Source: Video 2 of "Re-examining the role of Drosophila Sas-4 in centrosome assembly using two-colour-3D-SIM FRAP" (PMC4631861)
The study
The authors photobleach fluorescent proteins at individual centrosomes in living Drosophila syncytial embryos, which cycle rapidly between S- and M-phase without gap phases. They ask whether proteins of the pericentriolar material (PCM), which surrounds the mother centriole, join centrosomes from the cytosol together with the centriole protein Sas-4.

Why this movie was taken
It is a two-colour FRAP experiment in S-phase, when each mother centriole also assembles a daughter. Embryos come from sas-4 mutant mothers expressing Spd-2-GFP (PCM protein, Ubq promoter; left panel) and Sas-4-mCherry (centriole protein, its own promoter; right panel). Both panels are greyscale and show the same field. Spinning disk confocal, 60x objective; the paper's images from this system are maximum projections of 5 slices 0.5 µm apart. Bleaching is at t = 0 s; the clock runs from -30 s to 270 s over 11 frames, about 30 s apart. No scale bar is visible. The caption does not say which centrosome in the field was bleached.

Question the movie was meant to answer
After bleaching, does each protein's signal return at the centrosome, when, and with what position and shape?

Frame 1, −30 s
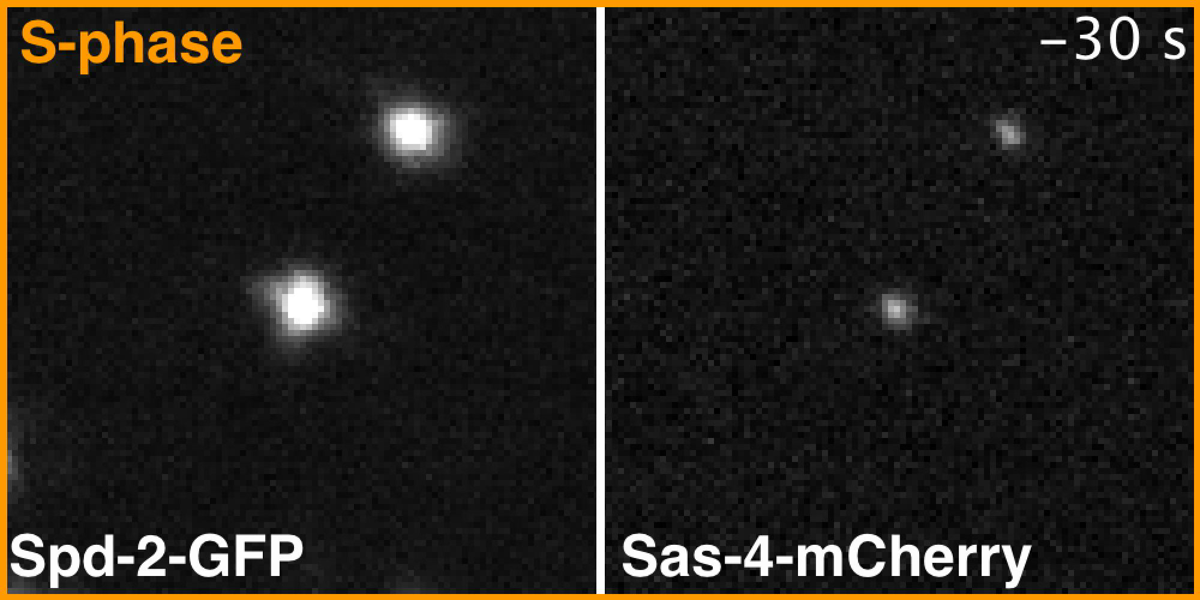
These are two centrosomes in the shared cytoplasm of a syncytial fly embryo, each a mother centriole wrapped in pericentriolar material (PCM) that nucleates microtubules. Sas-4 belongs to the centriole itself and is needed to build new ones, while Spd-2 helps build the PCM scaffold. Other work shows that Spd-2 is loaded close to the mother centriole and then spreads outward, so the PCM turns over continuously. In S-phase each mother also assembles a daughter, which should draw fresh Sas-4 from the cytosol.

Bleaching will darken the molecules already in place, so returning signal will mark newly arrived ones. If the two proteins arrive together as preformed complexes, they should recover with similar timing and place; if Sas-4 mainly enters the growing daughter, the two could differ.

Before the bleach, both centrosomes are fully loaded. Spd-2-GFP forms a bright, broad body with faint projections on the lower centrosome, probably PCM being drawn out along microtubules, whereas Sas-4-mCherry is confined to a small spot within each body, as expected for a centriole protein. The mother and daughter cannot be told apart at this resolution. The two centrosomes may be a separated pair serving one nucleus, but no nucleus is labelled to confirm it.

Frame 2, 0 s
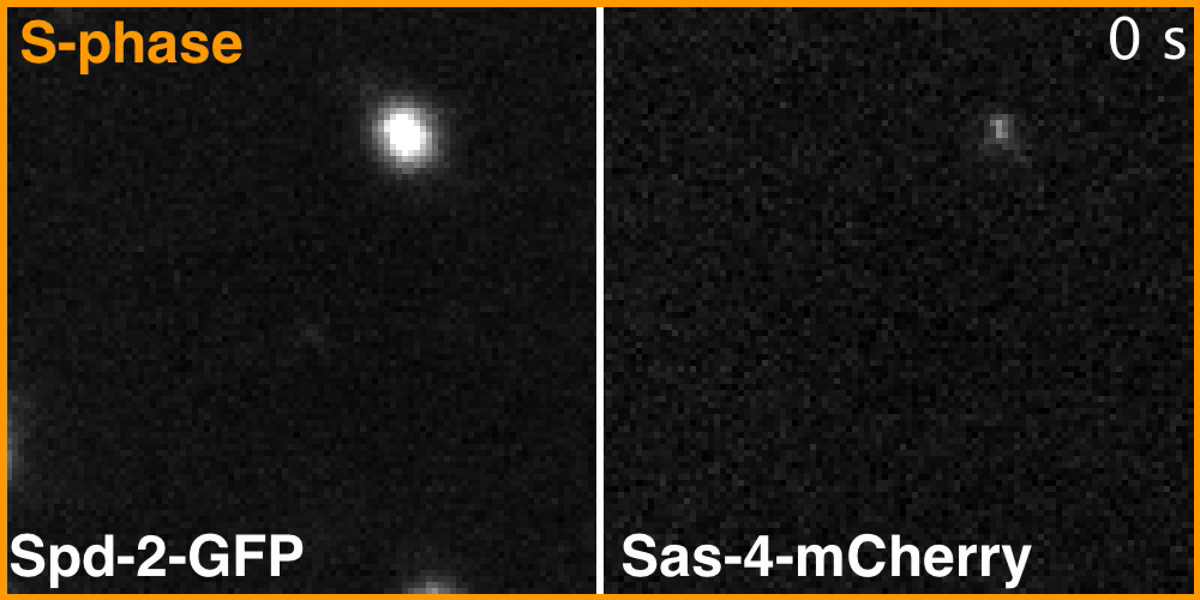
The lower centrosome has been bleached and now carries almost no visible Spd-2 or Sas-4, although its centriole and PCM are presumably still there. The laser destroys fluorophores rather than removing proteins, and a centrosome could hardly shed both its stable centriolar Sas-4 and its PCM this quickly while its neighbour keeps both. The upper centrosome still has a bright Spd-2 body and a Sas-4 spot, so it can serve as an internal control; its Sas-4 looks slightly weaker, but this is close to the noise.

A barely visible Spd-2 trace remains close to where the bleached centrosome lay. It could be unbleached remnant or the first molecules arriving from the cytosol, and one frame cannot separate these. Sas-4 shows nothing above background there. Both proteins therefore start from near zero, so signal that builds up here from now on should mostly report new recruitment.

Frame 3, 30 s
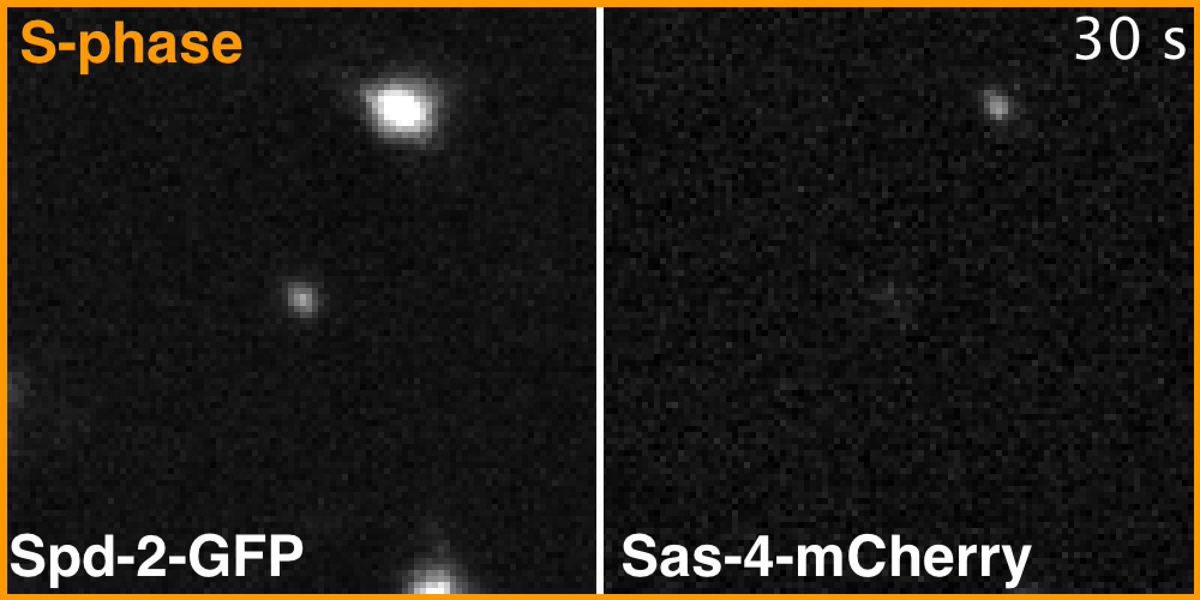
The bleached centrosome is already taking in fresh Spd-2 from the cytosol: the barely visible trace has become a clear, compact spot within 30 s. A bleached remnant would not brighten like this, so the signal reports new recruitment. The spot is only a little over half as wide as the Spd-2 body this centrosome had before the bleach, and almost nothing has returned in the outer PCM. That fits loading close to the mother centriole, as reported from earlier FRAP work [PMC4175739]; exchange throughout the PCM would have refilled the whole width, and at this brightness it would have shown.

Sas-4 has returned as a very faint, diffuse smudge at about the same place, just above the noise. The first Sas-4 may be entering a growing daughter, but the dimmer mCherry signal prevents a direct comparison of rates. The unbleached neighbour keeps its bright Spd-2 body and Sas-4 spot, and both centrosomes have shifted in the same direction, probably carried by cytoplasmic movement.

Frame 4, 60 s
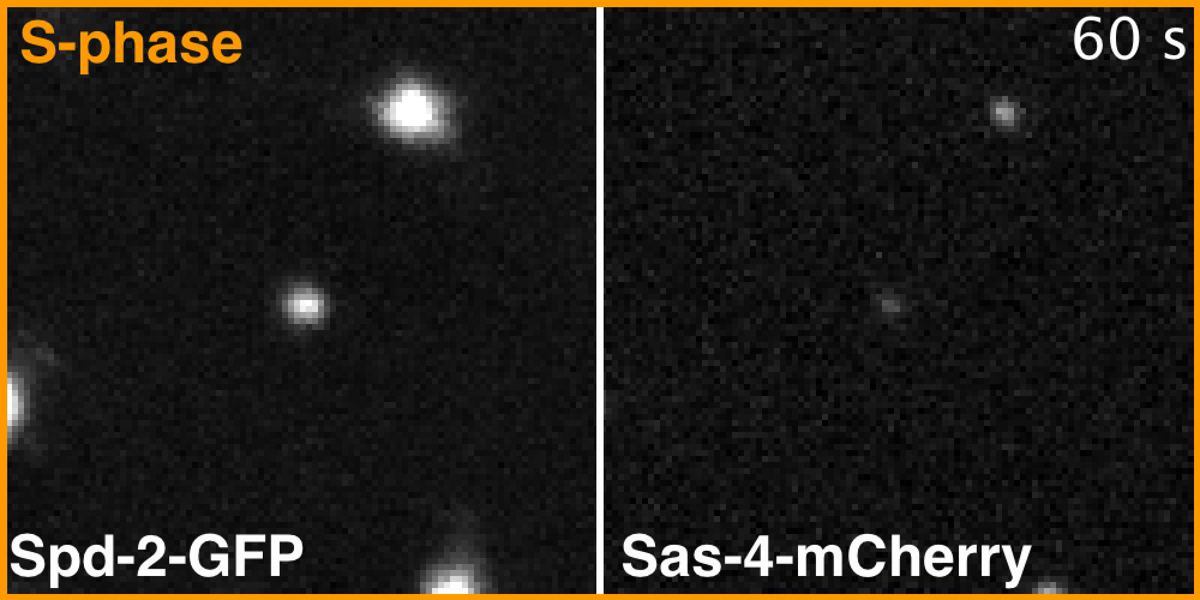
The bleached centrosome keeps recruiting Spd-2, and new Sas-4 is now clearly detectable as well. Its total Spd-2 signal has about doubled since 30 s, and the spot is slightly wider, though still much narrower than before the bleach. The widening is more than added brightness would give, because the profile broadens in proportion to its peak, so some new Spd-2 is probably starting to move outward from the mother centriole.

The earlier Sas-4 smudge has become a faint, compact spot with about a quarter to a third of the signal this centrosome had before the bleach, so it was real incorporation. It sits slightly to one side of the Spd-2 centre. Other work using this two-colour approach finds such an offset, because Sas-4 joins the growing daughter while Spd-2 loads around the mother [PMC8767211]. Here the offset is only a little larger than the one the same centrosome showed before the bleach, so it does not by itself locate the new Sas-4. The neighbour's Spd-2 and Sas-4 change little.

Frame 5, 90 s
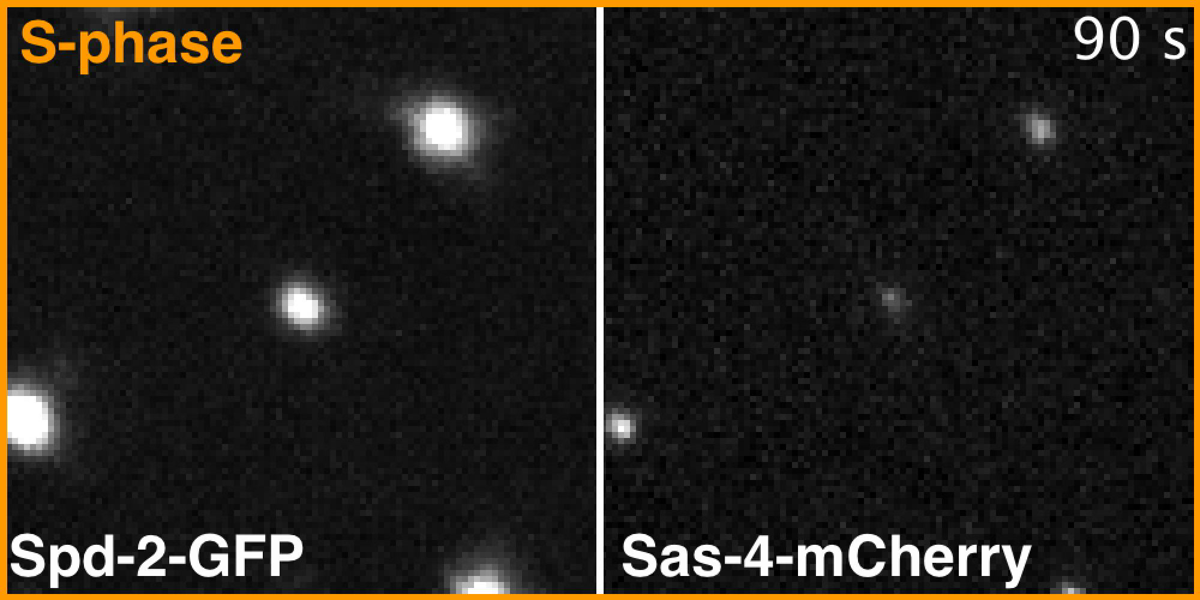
The bleached centrosome keeps loading Spd-2 rapidly, and its Sas-4 rises modestly too. Its Spd-2 core is clearly brighter than at 60 s, and the spot has become wider and slightly elongated. Some newly loaded Spd-2 is probably moving outward into the PCM, because a weak signal is now appearing well outside the core where there was almost none, but the broad pre-bleach body has not returned.

The new Sas-4 remains a compact spot, somewhat brighter than before and at about two-fifths of its pre-bleach level, while the neighbour's Sas-4 also reads slightly higher. The step is small against the noise, but it continues the rise seen since 30 s and fits gradual addition to a growing daughter centriole. Sas-4 again lies about a pixel from the Spd-2 centre, in a somewhat different direction, so noise or rotation of the centrosome could account for it. The upper neighbour also retains its bright Spd-2 body and Sas-4 spot.

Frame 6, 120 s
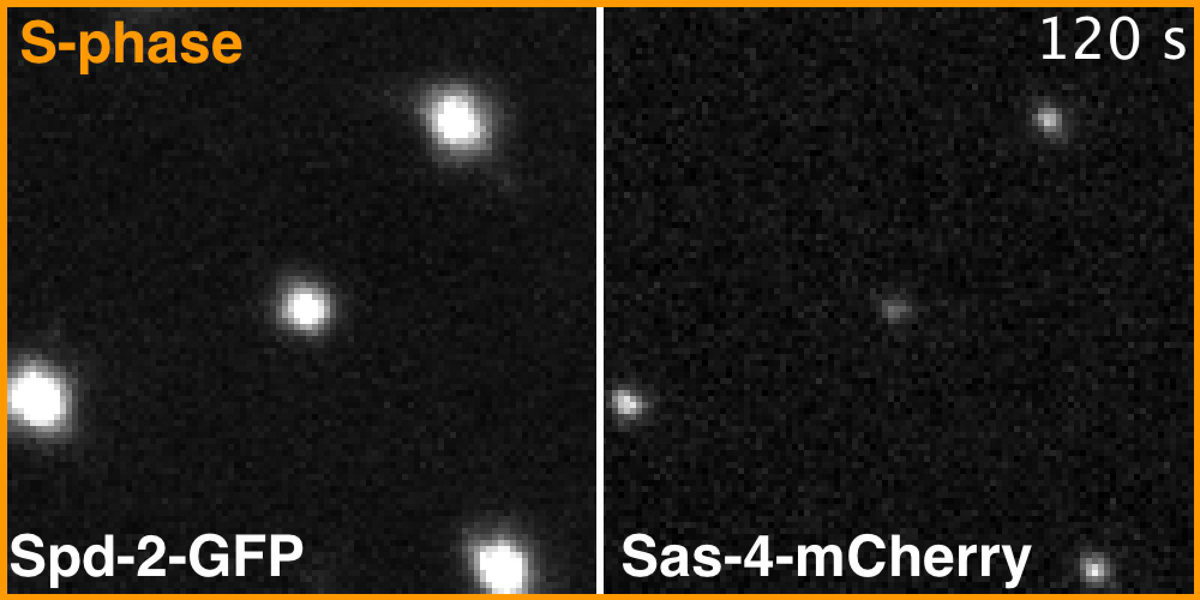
The bleached centrosome is still accumulating Spd-2, while its Sas-4 changes little over this interval. The Spd-2 spot has a larger bright core and a slightly wider dim fringe than at 90 s, but remains smaller than the neighbours' bodies. That fits continued loading near the mother centriole, with some molecules probably spreading into the PCM. The slight elongation seen earlier has gone, so it was not a lasting change in shape.

Sas-4 remains a compact spot, at most slightly brighter than at 90 s and now at nearly half its pre-bleach signal. It is therefore not a trace: a substantial amount has joined since the bleach, yet it stays confined to the centriole while Spd-2 broadens around it.

The new Sas-4 still appears about a pixel off the Spd-2 centre, and the unbleached centrosome at the edge of the field shows a similar offset, so the position remains compatible with a growing daughter but is weak evidence here. The unbleached centrosomes keep strong signals of both proteins.

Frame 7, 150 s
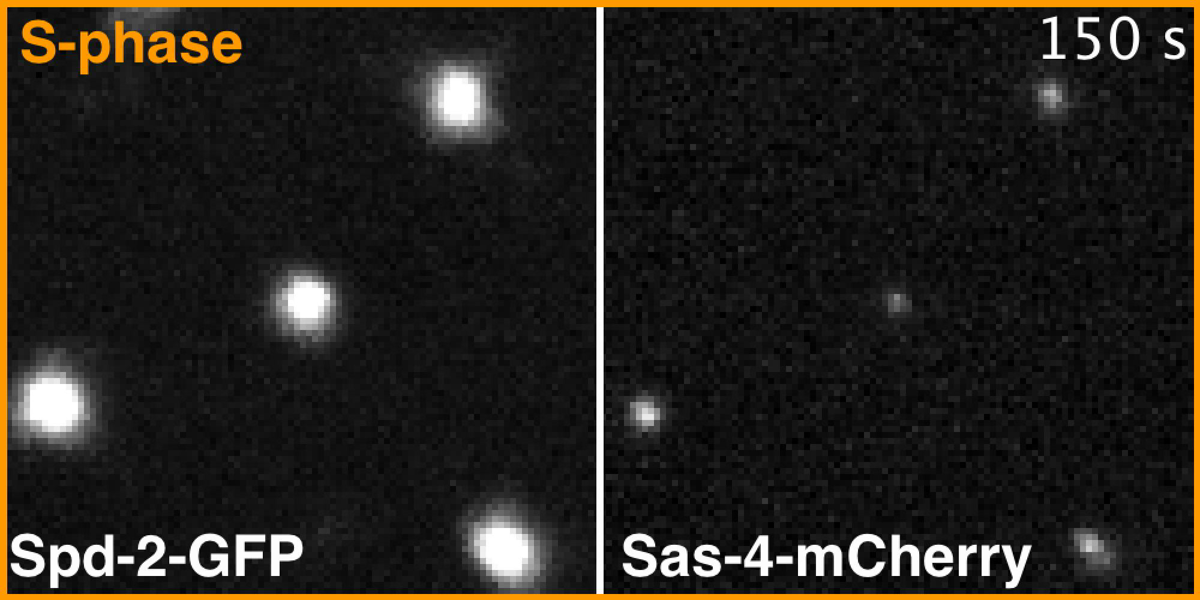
The bleached centrosome makes one of its largest Spd-2 gains, and the new material now occupies much more of the PCM. Its bright core is clearly wider than at 120 s, and its body is almost the size it had before the bleach, though still smaller than those of its unbleached neighbours. Signal in the outer PCM has risen proportionally more than signal nearer the centre since 60 s, which fits newly loaded Spd-2 moving outward from around the mother centriole while more joins behind it, as described in earlier work [PMC4175739]. The cores are saturated, so the peak itself cannot be followed.

Sas-4 stays a compact point and shows no clear gain over this interval. It is nevertheless brighter than at 60 s, at about half its pre-bleach signal, and it does not spread with Spd-2, so the two are not accumulating with one shared distribution.

Sas-4 lies within about a pixel of the Spd-2 centre, and the unbleached centrosomes show offsets as large or larger, so channel registration or noise could explain it. A growing daughter remains plausible from other work.

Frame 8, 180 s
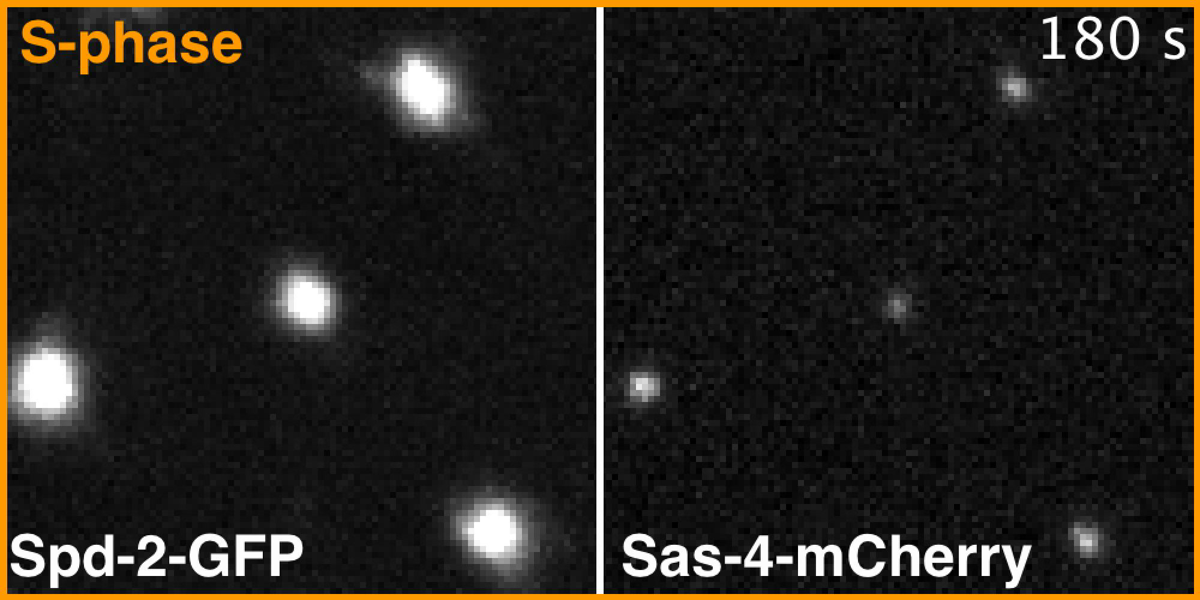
The bleached centrosome shows no net Spd-2 gain over this interval. Its bright core is about as large as at 150 s and now a little elongated. Loading and loss may be closer to balance for the moment, though one interval is little to go on and the saturated core could hide further gain.

The outer PCM is being drawn out around several centrosomes: the upper neighbour lengthens and carries a faint Spd-2 projection, and the left one tapers to a point. The bleached centrosome now has a very faint Spd-2 wisp on one side as well, its first since the bleach, so some new Spd-2 has probably reached the outer PCM. Microtubules, which are not labelled here, or cytoplasmic flow could be pulling this material outward; earlier work shows Spd-2 projections extending along centrosomal microtubules [PMC4175739].

Its Sas-4 remains a compact point, perhaps slightly brighter and now at just over half its pre-bleach signal, but still dimmer than in the neighbours. New Sas-4 could be joining a daughter while the bleached Sas-4 stays in the mother, so this recovery does not measure how much old protein has been exchanged.

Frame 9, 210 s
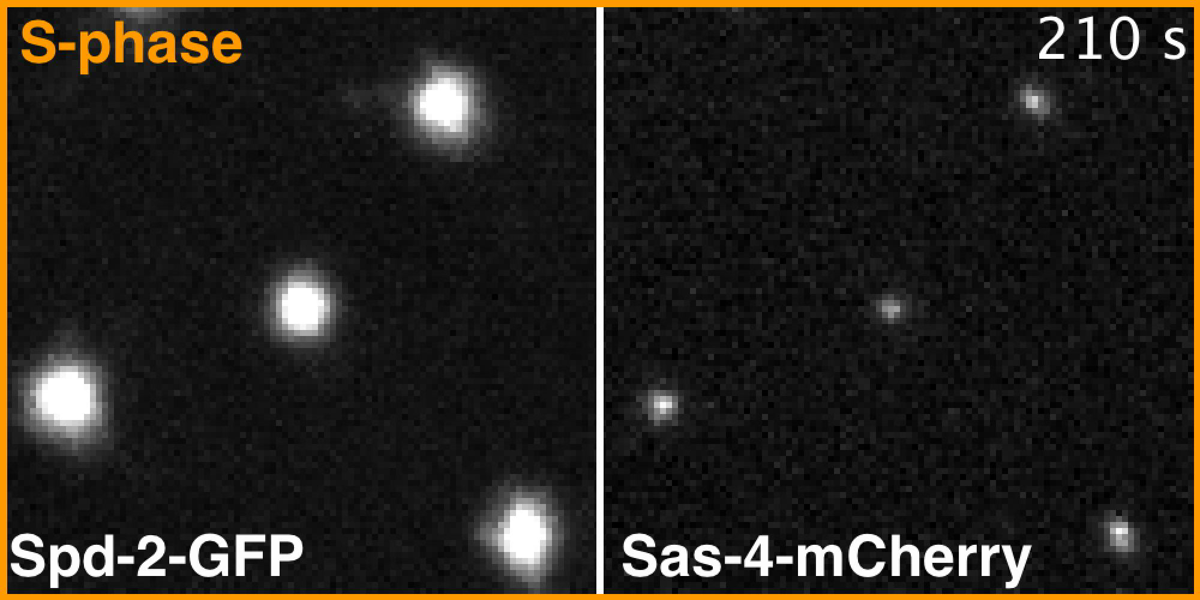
The bleached centrosome gains both proteins over this interval. Its Spd-2 body is larger than at 180 s by roughly a tenth to a fifth, more than its neighbours change, so the pause at 180 s was not a lasting balance. The body is slightly less elongated and now about as large as before the bleach or a little larger, though still smaller than those of the unbleached centrosomes.

Its Sas-4 brightens visibly into a sharper compact point, reaching nearly two-thirds of its pre-bleach signal, while Sas-4 in the upper neighbour changes much less. New Sas-4 is therefore still being added. It stays confined to the centriole while Spd-2 fills a broad PCM, which fits continued growth of a daughter centriole, not resolved here, rather than the two spreading as one shared complex.

The outer PCM keeps remodelling: the upper centrosome rounds up but retains a faint Spd-2 wisp on the side where it had a projection, the left one keeps a shorter taper, and the bleached centrosome still carries its very faint wisp. Material drawn out along microtubules, or carried by flow, would look like this.

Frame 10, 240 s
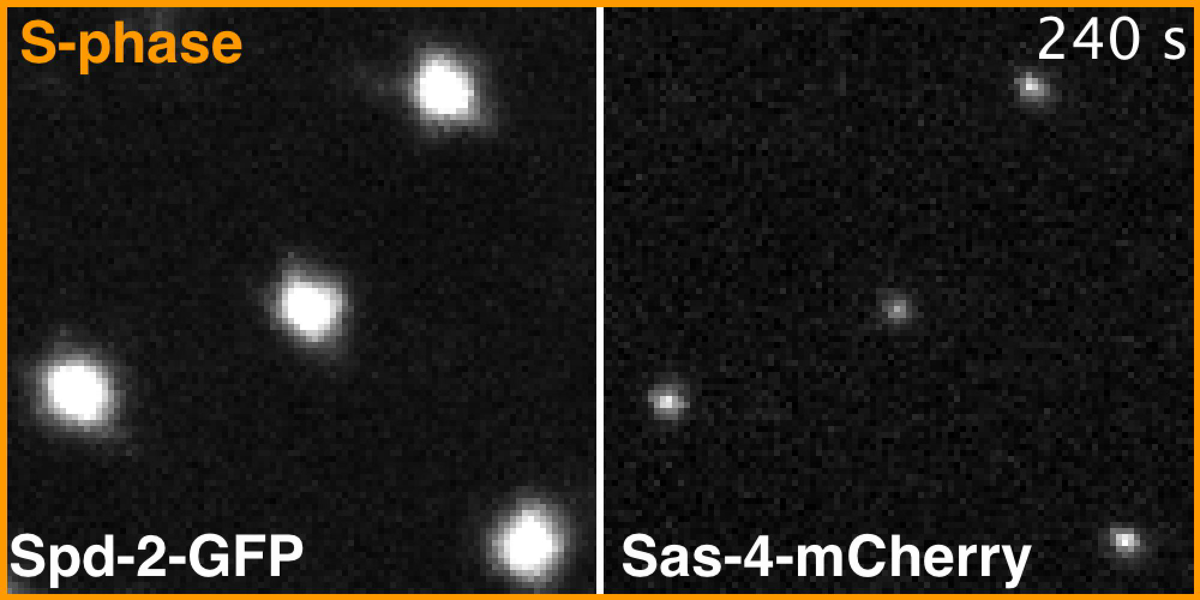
The bleached centrosome's refilled PCM grows again and now shows the irregular outline seen in its unbleached neighbours. At 210 s its Spd-2 body was rounder, with one faint wisp; now the core is clearly broader, and dim extensions leave it on two opposite sides, the stronger one on the side of the wisp. New Spd-2 has therefore probably reached the outer PCM, where microtubules or flow can draw it out, as outward spread from the mother centriole predicts. The body now exceeds its own pre-bleach size, and the upper neighbour has also enlarged since before the bleach, so the PCM is probably growing as well as exchanging.

The upper and left neighbours extend partly along the same axis, so a shared cytoplasmic flow could contribute. Movement blur is less likely, because Sas-4 in the bleached centrosome stays compact and the fourth centrosome remains nearly round.

Sas-4 at the bleached centrosome holds the level it reached at 210 s. None is detectable in the extensions, but mCherry is too dim to reveal a small amount there; the firmer contrast is between a compact Sas-4 point and a broad Spd-2 body.

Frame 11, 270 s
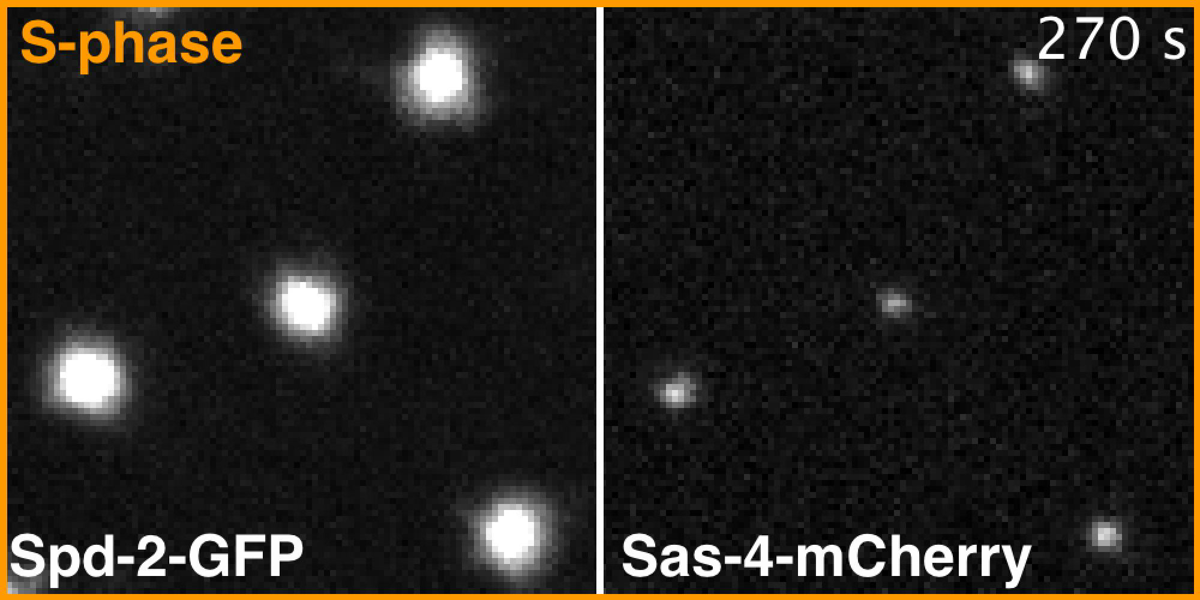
The bleached centrosome's PCM shows no further net Spd-2 gain over this last interval. Its core is no broader than at 240 s, and its two opposite extensions have weakened into a more even fringe, while the upper neighbour keeps the wisp it has carried on the same side since 180 s. The outer PCM is thus deformed for a minute or more at a time. The best evidence of outward spread is the overall course, from a narrow spot at 30 s to a body a little larger than this centrosome had before the bleach, with the outer PCM filling later than the centre. Recovery may be near balance, but saturation hides the core and an earlier pause proved temporary.

Sas-4 remains a compact point, unchanged within the noise since 240 s, and Sas-4 in the neighbours also holds steady. It now has about 70% of its pre-bleach signal, built up gradually since 30 s. Sas-4 therefore returned substantially but stayed compact, while Spd-2 refilled a broad PCM. This argues against their accumulating as one fixed complex, and fits steady Sas-4 entry into a centriole, probably the growing daughter, which is not resolved here.

